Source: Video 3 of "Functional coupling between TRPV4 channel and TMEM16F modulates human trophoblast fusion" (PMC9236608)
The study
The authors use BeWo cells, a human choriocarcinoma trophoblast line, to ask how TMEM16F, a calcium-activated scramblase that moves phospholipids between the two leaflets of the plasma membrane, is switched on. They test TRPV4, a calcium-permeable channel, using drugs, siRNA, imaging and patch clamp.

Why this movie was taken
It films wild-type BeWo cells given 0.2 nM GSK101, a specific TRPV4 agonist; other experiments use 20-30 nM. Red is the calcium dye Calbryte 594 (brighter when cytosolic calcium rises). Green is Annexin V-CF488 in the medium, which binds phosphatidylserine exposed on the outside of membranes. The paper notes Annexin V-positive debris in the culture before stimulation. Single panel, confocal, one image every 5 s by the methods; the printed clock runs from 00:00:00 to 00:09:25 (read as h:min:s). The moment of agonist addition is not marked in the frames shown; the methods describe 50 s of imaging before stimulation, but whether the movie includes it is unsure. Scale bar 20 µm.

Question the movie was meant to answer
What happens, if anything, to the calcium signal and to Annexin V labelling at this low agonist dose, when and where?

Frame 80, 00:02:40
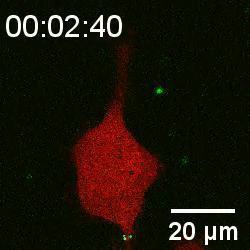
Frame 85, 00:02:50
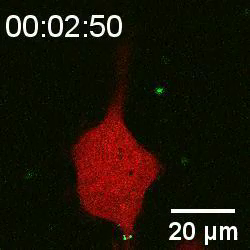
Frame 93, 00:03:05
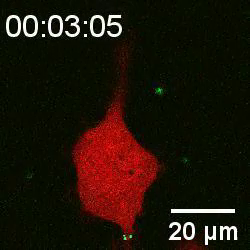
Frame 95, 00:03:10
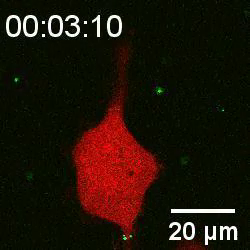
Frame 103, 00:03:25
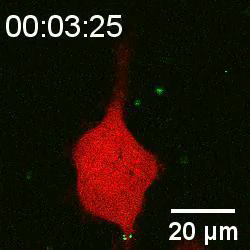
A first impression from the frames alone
Single calcium transient with a slow ramp and an abrupt recovery, the reverse of a usual release spike. Seen: Calbryte climbs through the whole body from about 02:25 with no front, reaches about twice rest near 04:10, then falls to rest by about 04:45. The climb takes about 100 s and the fall about 35 s. Known: store-release spikes usually rise faster than they decay, TRPV4 can be inhibited by the calcium it admits, and calmodulin stimulates the plasma-membrane pump. Inference: weak TRPV4 entry outruns the pumps until a threshold-like shut-off closes the channels while the pumps are still fully stimulated. If so, the cell may have its own ceiling on TRPV4 signalling at low agonist. Dye saturation or focus could alter the shape, but little of the body reaches the top of the display range.

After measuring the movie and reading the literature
Slow-rising, fast-falling calcium pulse in one trophoblast
At a very low dose of a TRPV4-opening drug, one placental cell's calcium climbed for over a minute and then dropped about three times faster, but only 2 of the 11 pulses measured at this dose had that shape clearly, and what ends the pulse was not tested.

What ends this calcium pulse was not tested: I found no blocker, vehicle, calcium-free, store or pump experiment at 0.2 nM, and the movies cannot supply one. What can be checked is the shape, and the first reader described it correctly. The body climbed from about 2:35, peaked at 4:10 at about twice rest, and was back by 4:50. The 10-90% rise took 78 s and the fall 24 s. All 25 body tiles share the asymmetry and peak within 10 s of each other, so no front is visible at 5 s sampling. Under 2% of pixels saturate and the outline does not jump.

Is it the rule at this dose? I measured every detectable pulse in Videos 3 and 4 with one rule. Of 11 pulses in five cells, 2 rise at least twice as slowly as they fall, 3 do the reverse, and 6 lie between; a sixth cell gives none. Part of this favours the reader: the first pulses of both wild-type cells are slow up and fast down (3.3 and 2.15). My earlier reading of the neighbour's first pulse as a spike was a windowing error. Part does not: the neighbour's second pulse rises more than twice as fast as it falls, and none of 8 knockout pulses reaches a ratio of 2. The knockout cells are an imperfect match, and six of their pulses come from one noisy corner cell.

So the asymmetry is real but not general in what I counted, and a calcium-triggered shut-off of TRPV4 is neither shown nor excluded. Whole-cell current at 30 nM plateaus rather than closing and calcium at 20 nM stays high, but neither tests an intact cell at 0.2 nM. GSK101 desensitisation in HeLa-TRPV4 cells was partial and judged calcium-independent. Variable pulses from weak entry, stores and extrusion remain my preferred reading, by analogy with endothelium and trabecular meshwork; the store contribution in BeWo cells is inferred.

The trace is already in print. Figure 6B plots this cell, Figure 6 supplement 1 plots the knockout, and the text says calcium 'rapidly decayed'. Only the rise-to-fall comparison is left unsaid in the passages I read. Two wild-type cells in one movie cannot carry a mechanism. The decisive test is many wild-type cells at 0.2 nM with TRPV4 blocked just after the peak: if entry had already closed, the fall would not change. Emptying the stores would test whether entry alone gives the shape.

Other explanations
1) Reader's model, calcium-triggered TRPV4 closure with calmodulin-stimulated pumps still running (about 20%). For: fast, complete fall, slight dip afterwards (90.5 vs 94-98, though drift could do it), and 2 of 2 wild-type first pulses share the shape. Against: the neighbour's second pulse reverses it and 0 of 8 knockout pulses show it; whole-cell TRPV4 current at 30 nM rises and plateaus and calcium at 20 nM stays high, though neither excludes closure at 0.2 nM in an intact cell; GSK101 desensitisation in HeLa-TRPV4 is partial and was judged calcium-independent. Needs a blocker after the peak, current recording and pump inhibition: not done. 
2) Spontaneous activity unrelated to the drug (about 10%): needs vehicle; not found. Main cell and corner cell are quiet before the plotted agonist times, but baselines are only about 50-95 s. 
3) Dye or display distortion (under 5%): few saturated pixels; dye saturation would hide this asymmetry (inference). Needs a ratiometric dye; not done. 
4) Focus or movement (under 5%): no step. 
5) Signal from the neighbour (about 5%): early bump coincides with its peak near 2:05, but step changes are uncorrelated, r about 0.

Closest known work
Nearest: PMC9236608 (source; passages and Fig 6B opened): same cell, same trace. Left as new: only the rise/fall ratio and its variation among 11 pulses. 
PMC6692577 (passages opened): GSK101 in intact endothelium gives heterogeneous slow global rises from TRPV4 entry, then IP3-receptor waves; same agonist and heterogeneity, but the slow part persists rather than ending abruptly. 
PMC9008486 (passages opened): 25 nM GSK101 gives a peak at 2-3 min, decline to a plateau, and fluctuations in about half the cells, needing TRPM4; higher dose, no slow-rise/fast-fall analysis. 
PMC3038856 (passages opened): 10 nM GSK101 gives partial, calcium-independent desensitisation; not a full abrupt recovery. 
PMC6351496 (one passage): TRPV4 endocytosis after GSK101. Searches on pulse asymmetry and pump overshoot showed nothing close; the search covers titles and abstracts only.

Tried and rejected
Saturation, repeated frames, drift, focus step, background: none explains the shape. Hidden front: tile peaks agree within 10 s. Correlation between the two Video 3 cells: none. My first reading of the neighbour's first pulse as a fast spike (ratio 0.6-0.7) came from starting the measurement at 1:40, partway up its ramp; measured from the base it is 2.0-2.25, which favours the reader. Without smoothing the count is 14 pulses, of which 3 reach ratio 2 and 6 are at or below 0.5. Corner-cell ratios shift with smoothing (its first pulse 0.46 to 1.22; its last 1.5 to 2.6), so they carry little weight. Videos 1 and 2 cannot test shape; Video 1 is clipped at display maximum.

